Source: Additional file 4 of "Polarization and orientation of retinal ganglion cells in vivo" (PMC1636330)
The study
The authors film retinal ganglion cells (RGCs) differentiating in the eyes of live zebrafish embryos by time-lapse confocal microscopy, and ask how these neurons acquire their polarity within the retinal neuroepithelium.

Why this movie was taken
To follow an apical protein during the period when RGCs differentiate. The embryo expresses Par3-GFP, a fusion of a junctional complex protein used as a live apical marker (probably from injected mRNA, as in the related movies; no mutation or morpholino is mentioned). Single panel, greyscale; the bright signal is Par3-GFP. RGCs are not separately labelled. Labels in the first frame mark the retina, its apical (outer) and basal (inner, lens-facing) sides, the lens and the CMZ (ciliary marginal zone). Arrowheads, where they appear, mark signal the authors followed. Filming starts at 32 hours after fertilization; the printed clock (hours:minutes:seconds) runs from 0 to 13:50:00, about 10 min per frame over 84 frames. Scale bar 15 µm.

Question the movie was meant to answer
Where is Par3-GFP in the retina during RGC differentiation, and does its distribution change over time?

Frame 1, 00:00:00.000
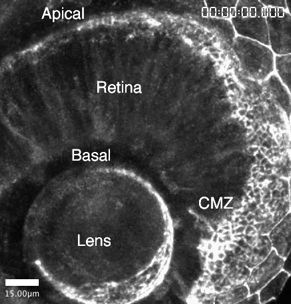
The neural retina at 32 hours is a pseudostratified neuroepithelium: progenitors span from the apical surface, facing the pigment epithelium, to the basal surface beside the lens. Par3 belongs to a junctional polarity complex that in other epithelia helps keep apical and basal membrane distinct. In zebrafish, the first RGCs are born at about this stage; their cell bodies settle basally, they send axons along the basal surface and withdraw their apical processes. The movie asks whether Par3 stays apical during this period or relocates as neurons form.

For now the neuroepithelium is clearly polarized. Par3-GFP concentrates in a narrow apical band, while the retinal depth holds only faint radial streaks, probably low-level signal in elongated cells, and the basal side has no comparable band. Where the optical section grazes the curved apical surface, the band opens into a honeycomb of outlines about 3–4 µm across, as expected for junctional belts around packed progenitor endfeet. Near the CMZ, a thin labelled strand runs from this mesh toward the lens; its identity is unclear. Par3-GFP also outlines larger, probably epidermal, cells outside the eye and marks part of the lens periphery. Because RGCs are unlabelled, no signal can yet be assigned to one.

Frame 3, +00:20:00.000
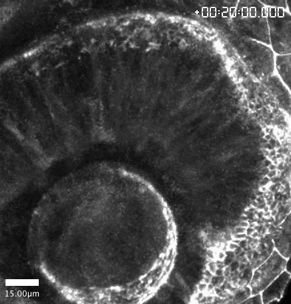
The neuroepithelium keeps Par3-GFP on its apical side over these 20 minutes, with no comparable band forming along the basal surface, so there is no sign yet of relocation to where RGCs settle. The faint radial streaks persist and some run nearly to the basal margin, as expected if elongated cells hold a little Par3-GFP along their length.

The apical belt in the central retina now looks deeper, with a ragged mesh and puncta beneath its outer edge. This is probably not Par3 spreading basally: the lens, epidermal outlines and endfoot honeycomb all shift too, so the eye has likely moved through the optical section, which now grazes more of the curved apical surface.

The strand near the CMZ is already gone at 10 minutes, leaving only a diffuse patch above the mesh by 20. A cell could have retracted a process, but the same shift in plane could also have removed it from view.

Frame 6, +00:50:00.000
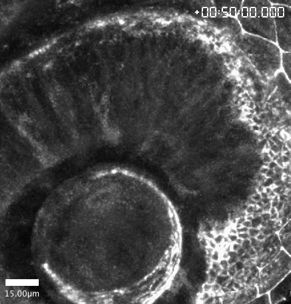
The progenitors keep Par3-GFP concentrated at their apical ends, and some elongated cells now show a fainter signal down to the basal surface. In the central retina one of these streaks gradually brightens and ends in a broadened foot beside the lens-facing margin. Weak curved profiles also emerge along that margin nearer the CMZ, building up over the 30 minutes. They could be progenitor endfeet or basally placed cell bodies, including young RGCs. All remain far dimmer than the apical junctions, so they more likely reflect excess fusion protein in cells coming into the section than Par3 moving to a basal domain.

The central apical belt has narrowed again and lost much of its deep mesh, which supports the earlier reading that its depth came from the sectioning angle. Toward the CMZ, meanwhile, more of the apical surface now lies face-on, and closed Par3-GFP rings outline neighbouring endfeet. The junctional network appears continuous there, but with the eye still drifting, individual endfeet cannot be tracked reliably enough to call rearrangements.

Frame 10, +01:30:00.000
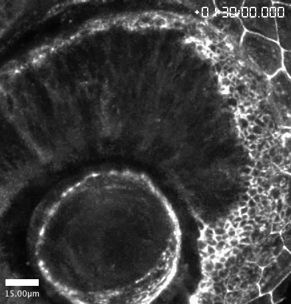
The progenitors keep Par3-GFP at their apical ends, and the basal signal that had been building does not become a domain. The whole section dims by about a quarter in one step between 1:00 and 1:10, lens and skin included, so a change of focus or brightness explains this rather than loss of protein from the retina. Measured against its neighbours, the broad-footed central streak keeps nearly the same strength, so those elongated cells still hold a little Par3-GFP along their length. The weak curved profiles nearer the CMZ do disappear over about 20 minutes. A faint, loop-like outline, possibly an elongated cell body, appears mid-depth beside the streak at 1:10 and is mostly lost by 1:30. Both were probably dimly labelled cells passing through the section.

Toward the periphery, more endfeet now lie face-on as closed junctional rings. A few rings are distinctly wider than their neighbours. They could be progenitors rounding up to divide, since retinal mitoses occur apically, but no division is visible and an oblique cut could also widen them.

A thin strand again joins the CMZ mesh to the lens-facing margin, and the lens outline is more complete. Both fit a change in depth, making retraction a less likely explanation for the strand's earlier loss.

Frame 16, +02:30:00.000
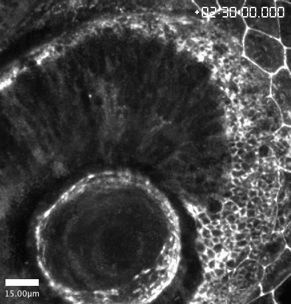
The progenitors still hold Par3-GFP in their apical junctions, and an hour on no continuous basal band has formed. Signal within the epithelium stays weak and patchy. The broad central streaks persist, and from about 2:10 a faint rounded profile, roughly 6 µm across, sits near the basal margin beside the earlier broad-footed streak. It could be a young RGC body or a swollen endfoot, but it lacks a concentrated Par3 cap. A small punctum at mid-depth lasts from about 1:40, perhaps a vesicle or aggregate of fusion protein.

The face-on junctional mesh advances several micrometres over the peripheral retina, most simply through continued drift in depth or eye growth. Dark round openings, some about twice an endfoot's width, come and go between frames. Their size and turnover strengthen the case for progenitors rounding apically for mitosis, though no division is resolved.

Near the CMZ, mesh now extends to where the thin strand lay, so that strand was probably the junctional sheet's edge rather than a cell process.

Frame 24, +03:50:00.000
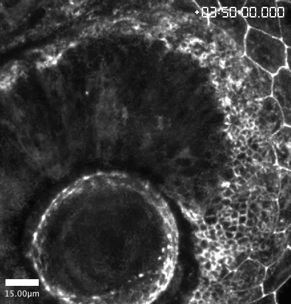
The progenitors keep Par3-GFP in their apical junctions through these 80 minutes, and the basal side still gains no band. The faint rounded profile near the basal margin blurs into the background without acquiring a Par3 cap, so it gives no evidence of an RGC relocating the protein. The broad central streak and mid-depth punctum persist. A weak, branched to triangular profile appears in the peripheral retina by 3:40, perhaps a dimly labelled cell entering the section.

Near the CMZ, a round opening about 6 µm wide persists at 2:40, but by 3:00 small junctional rings border or occupy its place. Other openings appear elsewhere later. A progenitor rounding apically, dividing and leaving smaller endfeet would fit this timing, but no new junction between daughters is resolved.

Epidermal outlines barely move while the lens shifts slightly and the central apical belt broadens into a patchy mesh. The eye is therefore probably moving or growing beneath the skin, so the whole embryo need not be drifting.

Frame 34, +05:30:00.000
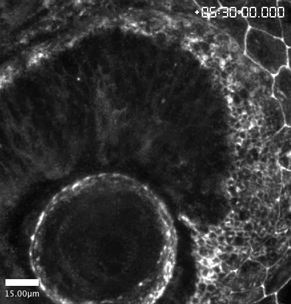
The progenitors still confine their strongest Par3-GFP signal to the apical junctions 5.5 hours in, and no basal band has appeared where RGCs settle. However, a small Par3-GFP punctum now travels basally inside the epithelium. It is visible at 4:30, roughly a third of the way in from the apical belt, and descends about 12 µm by 5:30, near 0.2 µm per minute, while the lens edge shifts by about 1 µm. By 5:30 a second punctum lies above it, nearer the belt. A young neuron withdrawing an apical process with Par3 at its tip would move this way, but so would a vesicle, and no cell body is resolved. The weak triangular profile in the peripheral retina fades without forming a bright Par3 domain.

Near the CMZ, the face-on junctional sheet withdraws outward, reversing its earlier advance, and its outer rings become finer and hazier. The epidermis barely moves, so the eye is probably turning or growing through the section rather than losing junctions. The thin bar returns at the CMZ margin as the mesh retreats, which supports its reading as the sheet's edge seen in profile.

Two round openings, each about 5 µm wide, lie side by side near the CMZ from 4:30 to 4:50. They could be progenitors rounding for mitosis or new sister cells, but no division is caught. The older mid-depth punctum drifts about 7 µm, mainly apically; some of this is tissue movement, because the central apical belt shifts 1–2 µm the same way.

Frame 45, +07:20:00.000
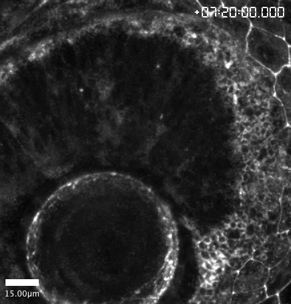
The progenitors keep Par3-GFP in their apical junctions and no basal band forms, but Par3-GFP puncta now make fast basal runs. The punctum seen near the belt at 5:30 descends about 17 µm by 6:00, more than 0.5 µm per minute, then slows and gains only about 8 µm more by 7:20. A second, arrowed at 6:20 just beneath the belt, descends about 10 µm by 7:00 and then stalls or slips slightly back. The lens edge moves by 1–2 µm and the older mid-depth punctum by only about 2 µm from 6:20 to 7:00, so tissue drift does not explain these runs.

A fast run followed by a stall is what a withdrawing apical process looks like when the RGC is labelled: in the companion double-label movie from this study, a Par3-GFP spot on the tip of one RGC's process retracts about 24 µm in an hour, near 0.4 µm per minute, then pauses. The puncta here could be such tips, but no cell body or detachment is resolved, and moving vesicles or aggregates remain possible.

The older punctum moves about 5 µm basally by 5:50, then mostly holds position. From 6:10 to 6:30 a thin labelled thread about 8 µm long runs basally from it, so it probably lies on or in a radial cell process.

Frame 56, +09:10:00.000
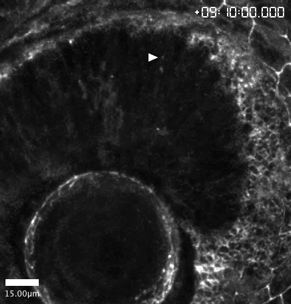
The progenitors keep Par3-GFP in their apical junctions and still form no basal band, while small Par3-GFP puncta follow separate paths inside the epithelium. The punctum that had descended from the apical belt gains only about 2 µm by 8:30, so its fast phase is over. A deeper one, above a faint cell-like patch, moves about 6 µm basally, mostly between 7:40 and 8:00, then slows. A new one, arrowed at 9:00 just beneath the central belt, drops about 4.5 µm by 9:10. These uneven descents fit Par3 on the withdrawing apical tips of young RGCs, though vesicle transport would fit too.

The oldest punctum behaves differently. It wavers by about 5 µm until 8:40, then a spot that is probably the same one lies about 12 µm closer to the apical belt at 9:00, on a thin radial thread that extends basally from it. At 9:10 a streak about 8 µm long lies on the same line, deeper in the epithelium. Reversal along a thread suggests Par3-GFP moving within a cell process rather than a free retracting tip.

Between 7:40 and 8:40 a bright punctum also sits less than 10 µm from the lens edge, close to the basal margin, then is lost. It may lie in a young RGC or be an aggregate, but it stays a single spot and spreads along no basal surface.

The peripheral mesh withdraws several micrometres farther outward, continuing the eye's probable drift through the section. A 6 µm opening near the CMZ at 8:00 is gone by 8:20, again compatible with apical mitosis.

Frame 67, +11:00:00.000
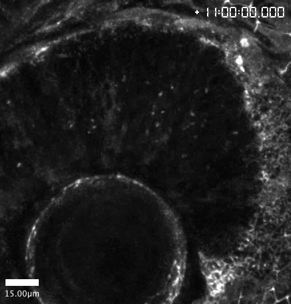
Cells in the central retina now hold many Par3-GFP puncta and several carry them basally, although the apical junctions remain the main site and no basal band forms. The arrowed punctum drops another 4–5 µm by 9:20, near 0.45 µm per minute. At the same time the thread that carried the oldest punctum is seen joined to the apical belt, with a bright spot about 6 µm beneath it, so that process still reaches the surface.

More spots appear from 9:30, and the clearest ones in the central retina roughly triple, from about 5 at 9:20 to 15 by 10:40. Three can be followed for 70–80 minutes, descending 6–11 µm relative to the lens, about 0.1 µm per minute, while the apical mesh keeps its distance from the lens within 1–2 µm. The broad central streak stays in view, so a new plane of section alone is an unlikely cause. Many young neurons withdrawing Par3-bearing apical tips would produce this. Some may be amacrine cells, which in zebrafish reach mid-retina before most retract their apical processes (PMC4529032). Endocytosed junctional protein or aggregates could give similar spots. The puncta stop well short of the lens-facing margin, arguing against Par3 switching to a basal domain.

The peripheral junctional mesh withdraws farther and its rings become less distinct, probably through continuing eye growth or drift and a general fall in signal. Two bright bodies, about 4 µm wide, are clear along its outer edge by 11:00; their identity is unclear.

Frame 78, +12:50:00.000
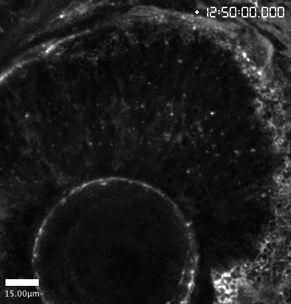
Cells across the central retina, and now farther toward the periphery, hold Par3-GFP puncta, while the apical junctions stay brightest and no basal band forms. Most puncta that can be followed keep shifting basally relative to the lens, but slowly, typically about 0.04 µm per minute.

One spot in the peripheral retina gives a good view of a descending punctum with a process. It moves about 8 µm basally from 11:40 to 12:10, near 0.3 µm per minute, and appears as short streaks along the way. It then slows, moving about 3 µm in the next 40 minutes. At 12:30 it carries a thin tail about 7 µm long, running obliquely toward the basal side, which is mostly lost from view by 12:50. A young neuron whose shortening apical process holds Par3 at its tip would look like this: the spot leads at the apical end and the process extends below it. No cell body is resolved, though, and a vesicle moving within a process could look alike.

The peripheral junctional mesh moves outward again, but the lens and CMZ shift similarly by about 5–6 µm, so whole-eye movement explains most of it. The two bright bodies at its edge change shape and are replaced by several smaller pieces by 12:50; their identity stays unclear.

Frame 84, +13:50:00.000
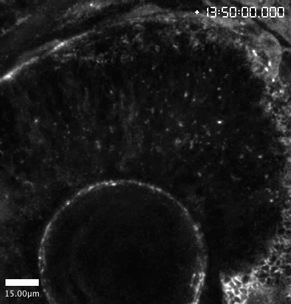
Cells in the more peripheral part of the retina now carry more Par3-GFP puncta beneath the apical surface, and a few make clear basal runs. One spot, bright at 12:50, descends about 14 µm relative to the lens by 13:50, near 0.2 µm per minute, and is stretched radially at 13:20. Two others, one above the other, descend about 5 and 2 µm in the last 20 minutes. Most tracked spots show no net radial movement, and the brightest shifts only about 2–3 µm in the hour, so eye drift does not account for the long run. Its speed and direction fit young neurons withdrawing Par3-bearing apical tips, although vesicle transport remains possible without visible processes. The central apical belt also broadens into a speckled mesh, probably cut obliquely, so some spots just beneath the surface may be junctions.

The bright bodies at the outer edge briefly form a 6 µm bar at 13:30, then separate pieces, identity unknown.

At the end of filming, about 46 hours after fertilization, the apical junctions still dominate and no basal band has formed. Par3-GFP therefore gains an internal, punctate population without switching to the basal surface. Unlabelled RGCs leave the puncta's owners unproven.

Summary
Retinal progenitors span the neuroepithelium and are joined at their apical ends by junctions that contain Par3. From 0:00 (32 hours after fertilization), Par3-GFP marks these junctions as an apical band, or as a honeycomb where the surface lies face-on. Faint streaks and profiles reach the basal side but never form a Par3-rich domain. From 4:30 single puncta begin to travel basally: about 12 µm by 5:30, another about 17 µm from 5:30 to 6:00, an arrowed one about 10 µm from 6:20 to 7:00, and another about 9 µm from 9:00 to 9:20. Runs of 0.2–0.6 µm per minute are followed, where they can be traced, by slowing or a stall. From 9:20 to 10:40 clear puncta in the central retina roughly triple, and by 12:50–13:50 they extend peripherally, still with occasional long basal runs. Threads are seen with an older punctum (6:10–6:30, 9:00–9:20) and a tail on a descending spot at 12:30. Young neurons withdrawing Par3-bearing apical processes would explain most of this, but vesicles or aggregates could contribute. At 13:50 the peripheral and CMZ junctional mesh remains, and the basal side still has no band. Eye movement or growth explains much of the mesh's advance and retreat, and overall signal falls during filming, partly in one step at 1:10.

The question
Partly. The movie shows clearly that Par3-GFP stays mainly apical throughout (0:00, 1:30, 5:30, 9:10, 13:50) and never builds a band along the basal surface where RGCs settle and extend axons; one isolated spot near that margin at 7:40–8:40 does not spread. Its distribution does change: few puncta move basally from 4:30, and they are abundant from 10:40 to 13:50. That fits Par3 staying at the tips of retracting apical processes, so that RGCs would keep an apical identity there. The companion movie with a labelled RGC supports this: Par3-GFP sits on the tip of its apical process as it retracts about 24 µm in an hour, then pauses. This movie alone cannot show it, because RGCs are unlabelled, detachment is never seen and the plane drifts. The spot that descends from 11:40 and shows a tail at 12:30 is the best single match. The oldest punctum, which reverses along a thread still joined to the apical belt, warns that not every punctum is a retracting tip.

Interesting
1. Puncta become abundant centrally first and then more peripherally, while retina beside the CMZ still has few at 13:50 and the CMZ keeps a bright mesh. Puncta may follow the spread of differentiation, and later ones may include amacrine cells, which in zebrafish mostly retract their apical processes after reaching mid-retina (PMC4529032). Moderately sure of the pattern, less of the cause, given drift. Test: co-image with ath5 (atoh7) and ptf1a reporters and a membrane marker, and ask whether puncta are lost when atoh7 is removed.

2. Round openings 5–6 µm wide come and go in the apical mesh, some within 20 minutes (2:40–3:00, 8:00–8:20). They may be progenitors rounding for mitosis while keeping a Par3 junction. Moderately sure. Test: add a histone marker, image every minute in depth and block mitotic entry.

3. One punctum persists from 1:40, wavers at mid-depth, then a spot that is probably the same one appears about 12 µm nearer the apical belt at 9:00 on a thread that reaches the belt by 9:20. Par3-GFP may shuttle inside a process that is still attached. Low to moderate confidence, because identity across 10-minute steps is inferred. Test: image every minute with a membrane marker and disrupt microtubules.

